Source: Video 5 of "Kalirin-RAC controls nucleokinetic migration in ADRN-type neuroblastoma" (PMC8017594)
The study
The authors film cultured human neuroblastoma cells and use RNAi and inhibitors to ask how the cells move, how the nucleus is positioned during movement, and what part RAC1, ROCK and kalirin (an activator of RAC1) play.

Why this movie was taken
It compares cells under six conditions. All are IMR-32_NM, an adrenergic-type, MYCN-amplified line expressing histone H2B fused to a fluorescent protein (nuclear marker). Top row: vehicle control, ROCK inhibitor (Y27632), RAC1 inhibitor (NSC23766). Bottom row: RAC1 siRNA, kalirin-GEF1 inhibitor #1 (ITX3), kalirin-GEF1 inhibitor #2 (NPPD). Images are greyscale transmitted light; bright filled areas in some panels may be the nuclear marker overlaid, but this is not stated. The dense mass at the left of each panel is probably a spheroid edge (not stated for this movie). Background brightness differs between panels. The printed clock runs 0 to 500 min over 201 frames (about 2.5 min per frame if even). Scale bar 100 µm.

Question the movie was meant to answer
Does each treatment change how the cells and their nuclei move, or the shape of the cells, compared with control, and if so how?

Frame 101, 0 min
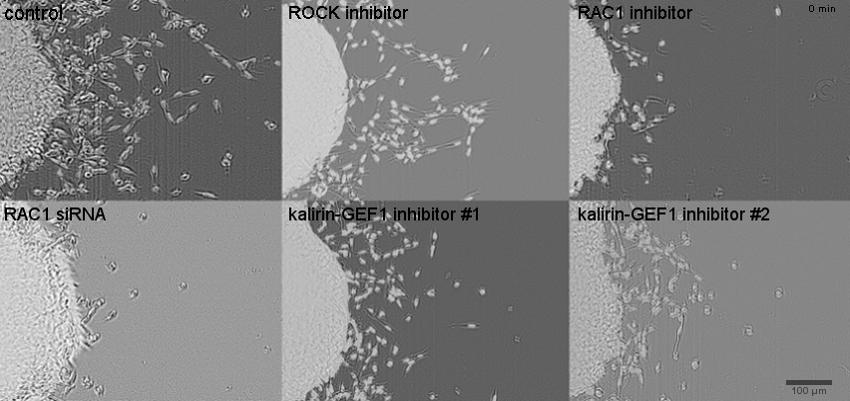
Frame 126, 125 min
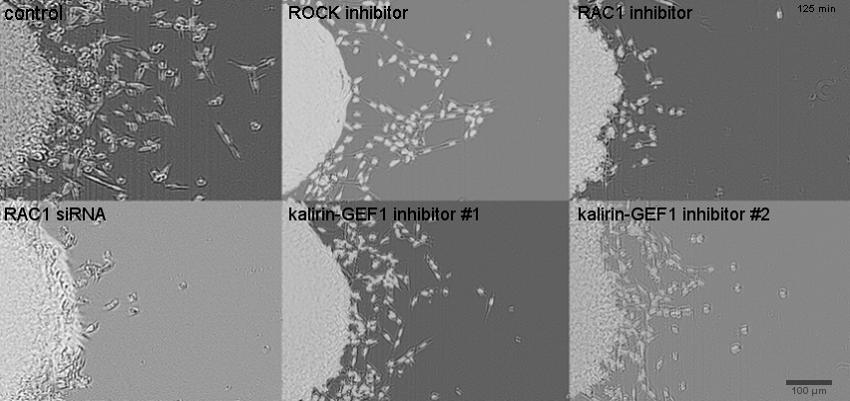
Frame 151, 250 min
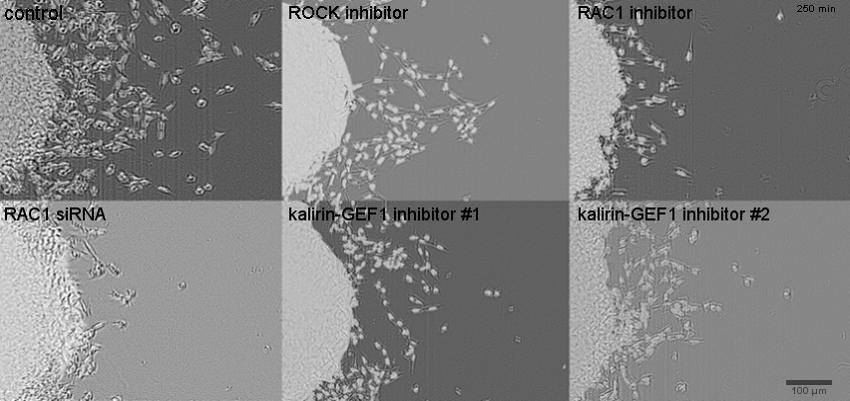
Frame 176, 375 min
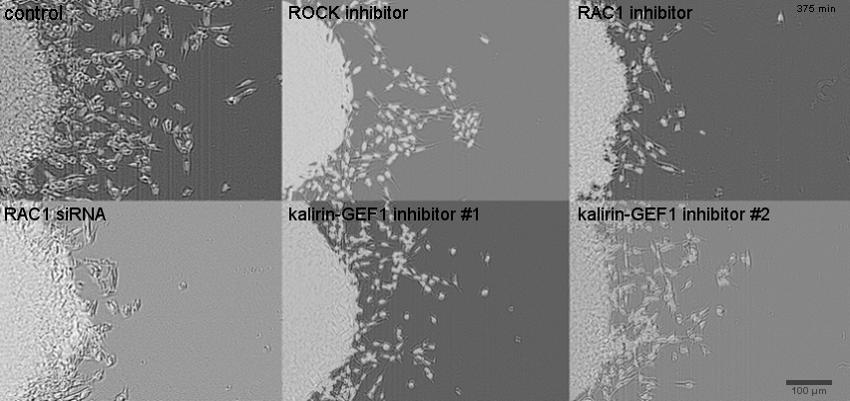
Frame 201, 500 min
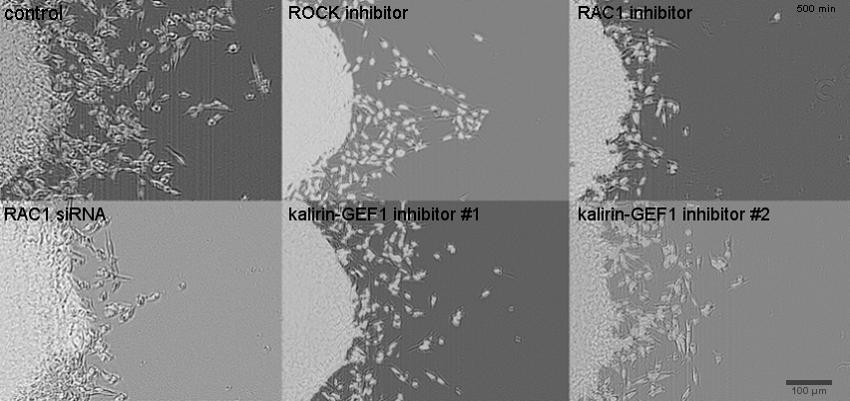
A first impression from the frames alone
A RAC1-inhibited cell's nucleus recoils along its own stretched tail within about 10 min. The earlier notes record a nucleus snapping back about 85 µm between 290 and 300 min, after the cell had crept forward while drawing out a long thin tail. Typical displacement for inhibited nuclei is only 9-12 µm in 30 min. The speed and the path along the tail suggest stored tension released when the front let go. RAC1 is known to support nascent adhesions as well as protrusion, so RAC1 may be needed to hold the front while the rear stays anchored and contractile (inference). If so, failed outgrowth under RAC1 inhibition is partly a loss of held ground and not only of protrusion. This is one cell, and two marker-positive bodies separate there afterwards, so a division or a second cell must be excluded.

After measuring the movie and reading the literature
Stretched neuroblastoma cell snaps back along its tail
One cell treated with a RAC1 inhibitor slowly drew out a long tail and then sprang back about 93 µm along it within 10 minutes; a second RAC1-inhibited cell and one ROCK-inhibited cell in other movies of the study did much the same, so the behaviour is not special to RAC1 and its cause is untested.

The event is real; its cause is untested. One long-tailed cell in the RAC1-inhibitor panel creeps about 94 µm over 80 min, leaving a thin tail, then jumps 66 µm in one 5-min interval and 27 µm in the next. It lands close to its outward path, with a remnant of tail still pointing ahead, and rounds up. Debris in the same field does not move appreciably, and both renderings in the file show the event.

The two bodies seen afterwards do not undermine it. From frame 166 the object is a dumbbell on a thin strand, but by frame 177 the masses have snapped together into one body. That argues against a completed division. A doublet cannot be excluded, because the object is somewhat larger than isolated neighbours.

In Video 7 a second RAC1-inhibited cell, with the green nuclear overlay and tethered to a cluster, snaps back about 35 µm in 5 min with its front free of contact. So contact with a neighbour, seen just before the first recoil, is not needed in general. The total under RAC1 inhibitor is two cells and three snaps.

Evidence against a RAC1-specific reading comes from Video 6, where a ROCK-inhibited cell springs back about 54 µm in 5 min. The paper's Fig 4G strip plots such jumps, which the authors summarise as failure to detach. No convincing recoil was found in the RAC1 siRNA candidates viewed. Recoil therefore is not peculiar to RAC1 inhibition, and does not require the ROCK activity that Y27632 removes; passive tension or residual contractility are inferences.

Which end lets go may be informative but is not established. In Video 1 an untreated cell with an equally striking tail releases the tail and its nucleus keeps its ground (by eye). A stretched control cell here collapses toward its outer end, although its mask merges with a neighbour. The front released in two of two scorable RAC1-inhibitor events and in the ROCK-inhibited cell. Two against two, chosen unblinded, is not a test, and automatic counting was too contaminated to supply one.

The wider claim, that recoil explains failed outgrowth, is not supported. This cell was moving toward the mass, and the snap carried it slightly outward. Rac1-null fibroblasts still form focal adhesions, so a general need for RAC1 in adhesion cannot be assumed.

Verdict: a confirmed few-cell example of recoil in stretched migrating cells, shown in the source paper for the ROCK inhibitor though not for RAC1. Blinded scoring of front versus tail release per stretched cell in every condition, at finer time sampling and with myosin blocked, would decide.

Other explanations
1. Ordinary stick-slip of IMR-32, independent of drug (about 60%; compatible with recoil as mechanics). For: the ROCK-inhibited cell recoils too, and stretched untreated cells also snap, though at the tail. Against: no clear front release in the untreated candidates viewed, which were few. Rates could not be compared.
2. Contact inhibition of locomotion as trigger (about 20%). For: the front touches a neighbour in frames 157-159, just before release. Against as a general trigger: the front is free in Video 7 frame 11 and Video 6 frame 146.
3. Active ROCK-driven contraction at the rear (about 20%). For: the paper says RAC1-inhibited cells maintained contractions. Against as a requirement: recoil persists in Y27632.
4. Doublet travelling in tandem (about 25%; alters identity, not the recoil). For: area about 40 px before and 39-51 px after fusion, against 34-35 px for isolated cells.
5. Two cells confused, or mitosis at the recoil (below 5%). Against: continuity and short rounding. Finer sampling would settle it.
6. Drift, splice or display artefact (below 1%).

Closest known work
PMC8017594 (source; passages and Fig 4, S4 opened): the nearest. Same line; Fig 4G already shows snap-back under the ROCK inhibitor. Left as new: the same behaviour in two RAC1-inhibited cells, not described there.
PMC4398973 (opened, passages): hemocyte contact inhibition, tension build-up and release with sudden lamellar recoil, also noted for chick fibroblasts. Same: contact followed by rapid recoil. Differs: lamella over about 20 s, not a whole cell body over tens of µm.
PMC3817791 (opened, passages): Rac1-null fibroblasts still form focal adhesions and spread but migrate poorly. Speaks against RAC1 being generally needed to hold on; recoil not found in the passages returned.
PMC2684528 (abstract only): Nudel knockdown gives edge shrinkage from poor nascent adhesion; different protein.
PMC6863396 and PMC3523968 (abstracts only): rear retraction and membrane tension; a front-protrusion, tail-detachment model.

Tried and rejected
Automatic linking to count large jumps in all six panels failed its positive control, missing the known event. A vanish-and-reappear detector caught frames 159 and 160, but most of the candidates viewed in RAC1 inhibitor (16 of 16 viewed), control (18 viewed of the right-hand candidates; 103 in the panel) and RAC1 siRNA (18 of 23) were false pairings. It also missed the second snap. Its candidates in the ROCK inhibitor (5) and two kalirin inhibitor panels (49, 50) were not viewed. In Video 1 the same approach gave 114 candidates; the 16 largest, viewed, were mostly false pairings. No recoil rate is claimed. A possible RAC1 siRNA snap at frames 151-153 was not convincing as one cell. Literature searches gave nothing closer, but two of the queries returned mostly unrelated papers, so absence of a match is weak evidence.

